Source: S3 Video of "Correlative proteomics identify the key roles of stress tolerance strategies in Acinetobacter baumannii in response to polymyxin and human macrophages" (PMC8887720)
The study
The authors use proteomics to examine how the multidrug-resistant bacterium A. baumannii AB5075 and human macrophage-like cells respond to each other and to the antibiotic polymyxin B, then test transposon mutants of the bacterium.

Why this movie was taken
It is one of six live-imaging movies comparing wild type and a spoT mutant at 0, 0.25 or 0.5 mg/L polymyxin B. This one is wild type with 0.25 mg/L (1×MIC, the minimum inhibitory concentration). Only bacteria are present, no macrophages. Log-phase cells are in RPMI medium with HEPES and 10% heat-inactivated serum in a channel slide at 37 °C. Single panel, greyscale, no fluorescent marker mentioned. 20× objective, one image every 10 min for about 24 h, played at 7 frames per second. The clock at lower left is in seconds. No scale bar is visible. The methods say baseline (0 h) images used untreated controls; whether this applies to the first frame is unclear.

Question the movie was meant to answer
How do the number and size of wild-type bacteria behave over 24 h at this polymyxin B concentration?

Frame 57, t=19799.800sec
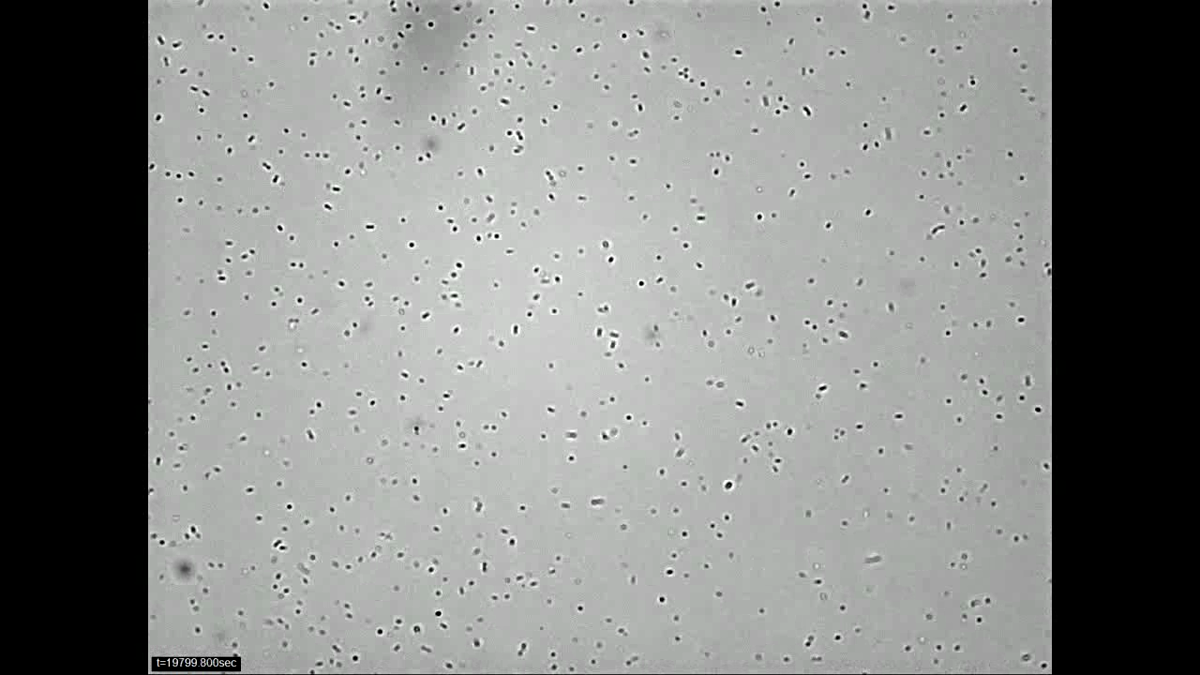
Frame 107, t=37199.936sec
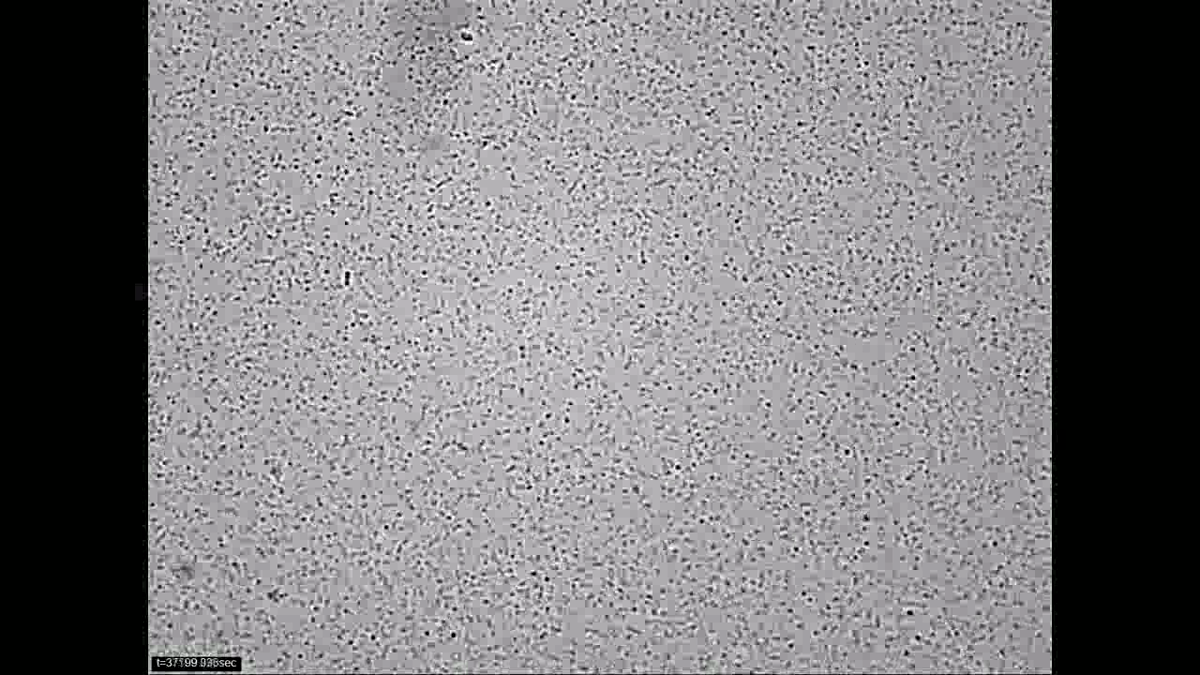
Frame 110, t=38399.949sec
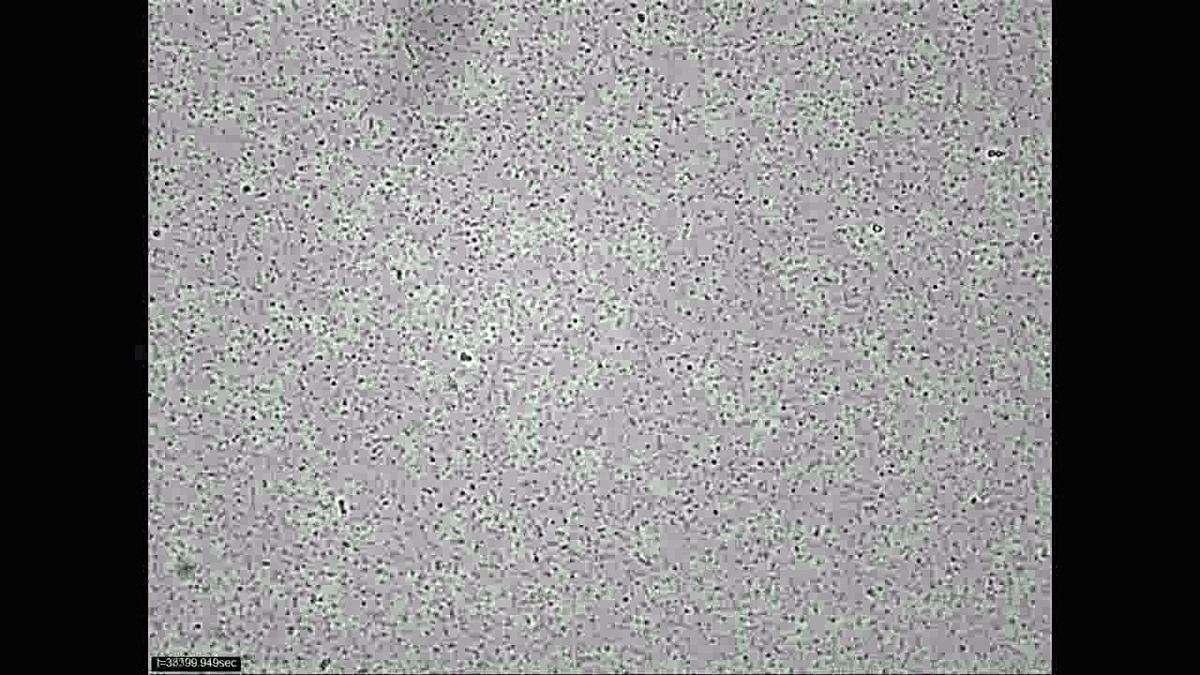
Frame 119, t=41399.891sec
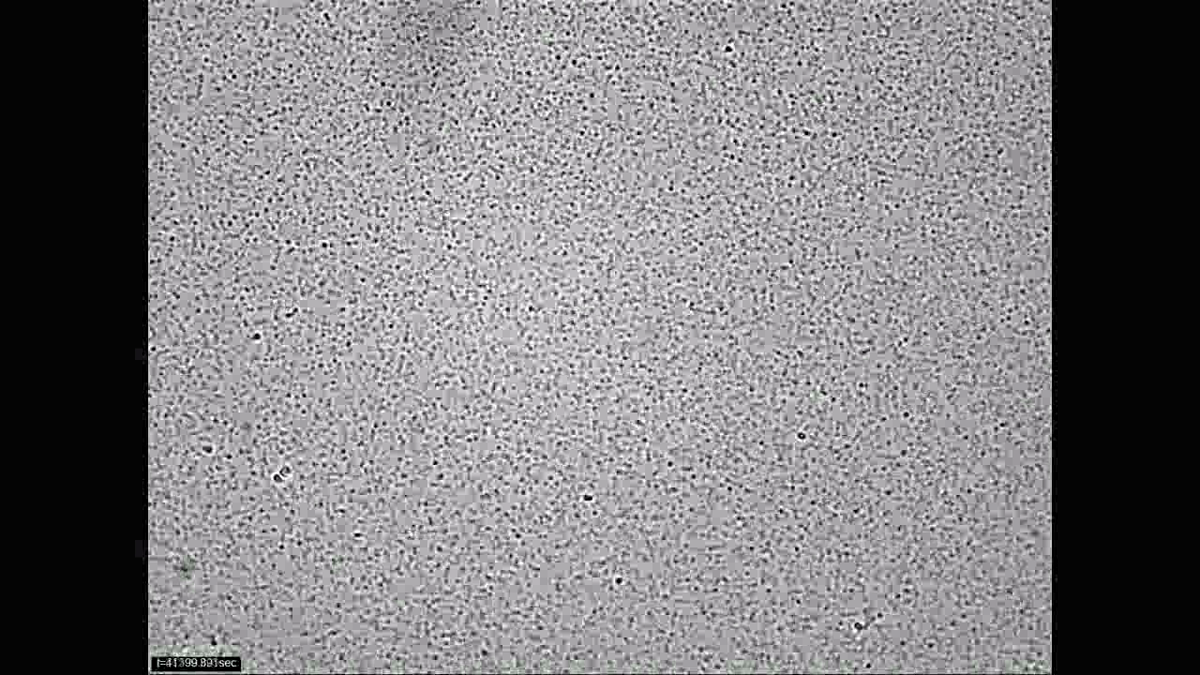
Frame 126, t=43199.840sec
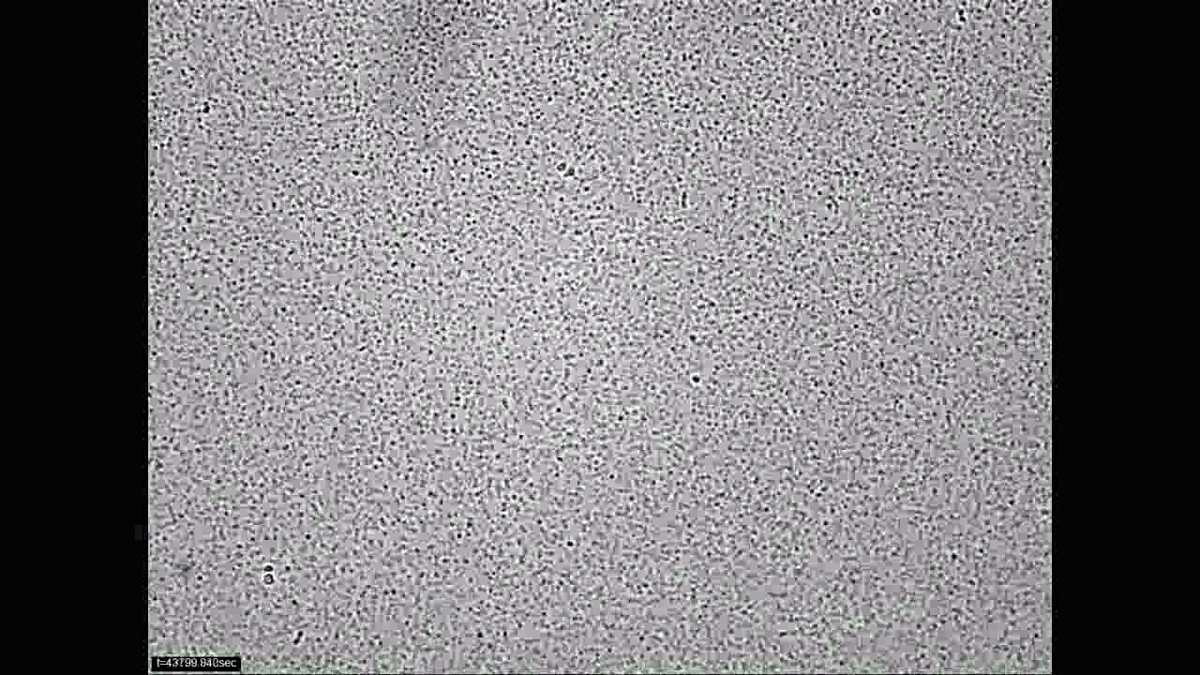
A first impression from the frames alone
A sharp-edged dense sheet of bacteria sweeps over a static sparse population within about 40 minutes. Seen: after hours at several hundred cells, a crowd with a well-defined margin enters at about 31,200 s, is half-way across in frame 93 and fills the field by 33,600 s. Cells ahead of the margin stay sparse. Local division cannot fill a field this fast. Passive flow should carry the sparse residents along with the crowd and blur the margin by mixing, so the sharp edge needs explaining. Inference: a cell-laden layer may be sliding along the floor as a density current, a colony or pellicle fragment may be moving, or the cells may be spreading by flagella-independent surface motility. The arrival time therefore does not measure local regrowth, which matters for any count-based comparison of strains in this assay.

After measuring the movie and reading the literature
Arriving bacterial crowd looks like sudden regrowth
In one movie, after nearly nine hours in polymyxin, a dense crowd of bacteria grown out of view moves across the field in 40 minutes, so a cell count there jumps without local division; slow fluid drift is the likely but untested carrier.

The missing test comes first: flow was not measured directly. What follows separates the seen front from its inferred cause.

Seen, one event. For about 8.7 h in 1x MIC polymyxin B the field holds roughly 600-800 wild-type objects. A dense crowd then enters from the top and crosses in 40 min. Its slanted edge moves about 200 px per 10 min, near 8-9 um/min on an inferred scale, with about eightfold higher density behind it. Stuck objects keep their pixels to frames 90-91, with the crowd already in view, so a stage shift is unlikely. Dust recurs in every movie and is no evidence. One row band rose from 37 to 247 objects in 10 min, too fast for division. The cells came from elsewhere.

The residents are not static, as the first reader had it: single-cell patterns change completely between images. One chain drifted up, reversed at frames 86-88, then moved down with increasing speed as the crowd came. Two other chains moved up hours earlier, and one debris particle moved down in the first 40 min. In one movie of the non-growing spoT mutant, a few aggregates also shift both ways along the vertical axis.

Inferred, about 65%: slow reversing flow, perhaps with a settled layer sliding on the floor, carried in a population grown elsewhere in the channel. Against it: the front outran the chain about 2.5-fold, a clump ahead barely moved, the object vote disagreed with the chain in two steps, and no flow signal emerged from whole-pattern correlation. Surface motility remains possible, and long cells are enriched behind the edge. A growth-and-diffusion wave would be several times slower and far broader, given assumed constants.

Other movies: 1 of 5 has a front, the 2x MIC wild type, and it is slower and diffuse. Untreated movies fill evenly; treated spoT movies never become dense.

The paper does not describe a front in the passages read. Fig 5 shows a step called 'rapid regrowth', and three of three curves compared resemble my single-movie counts about 1 h earlier, though ratios vary. If these fields were used, the timing and steepness of that step at 1x MIC measure arrival. Regrowth happened somewhere, and the wild-type against spoT contrast is not overturned.

Nearest known: E. coli travelling bands in a sealed microchannel (PMC8536744), driven by swimming. Tests needed: beads at short intervals, all twelve spots, sealed level channels and a pilus mutant.

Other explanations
COLLECTIVE SURFACE MOTILITY (about 15%): A. baumannii has twitching and surface-associated motility. For: sharp edge, front faster than the resident chain, long cells near the edge. Against: one resident chain joins the motion; aggregates in the non-growing S4 movie drift both ways on the same axis. The needed test, a pilus mutant, is not in these data.

GROWTH-PLUS-DIFFUSION WAVE (about 5% in S3): with an assumed 40 min doubling and D about 0.4 um2/s, expected speed is about 1.3 um/min and, at the measured speed, edge scale about 250 um; measured about 8-9 um/min and about 13 um. Not excluded for the slower S5 front.

LOCAL REGROWTH as the cause of the step (under 2%): needs a 3.6 min doubling.

STAGE SHIFT OR SPLICE (about 2%): stuck objects stay put to frames 90-91.

FOCUS CHANGE (about 2%): would not give a travelling slanted edge.

UNKNOWN OR MIXED (about 10%).

The first reader's objection that flow must carry residents and blur the edge is not decisive: at least one resident chain moves, and Brownian motion alone would blur an edge by only about 20 um in 10 min (calculation). A sheared flow could blur it more, which favours a floor layer if flow is right.

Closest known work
PMC8887720 (opened): the source; same data, the step is plotted as regrowth, no front described.

PMC8536744 (opened in passages): nearest known. E. coli travelling bands spread from the inlet into a microchannel, also with antibiotics. Same: a dense population enters the view in a channel. Differs: swimming cells, chemotaxis, sealed ends and stated absence of residual flow.

PMC8451467 (opened in passages): A. baumannii MAR002 twitching and surface-associated motility; supports the motility rival, no live front in liquid.

PMC13595966 (opened in passages): AB5075 with a polymyxin probe on gel pads for 1 h; no front in the passages read.

Abstract only: PMC10383686 (gravity concentrates bacteria at the channel floor); PMC4032360 (E. coli waves in linked habitats).

What is left as new: only that the step in this one movie, and probably in the published curve, records arrival rather than local division.

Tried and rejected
Whole-pattern cross-correlation found only fixed marks or noise, while the duplicate-frame control worked. Automatic debris tracking failed; its path is read from the contact sheet. Object displacement voting was near its second peak for most S3 and S5 steps, and disagreed with the chain for 85-86 and 90-91. Cells at the edge showed no consistent alignment with the motion. S5 clump motion was inconclusive. Early counts include a little black border, which affects left-right columns but not the top-bottom front. All 40 calls were used, so no further tracer test could be run.

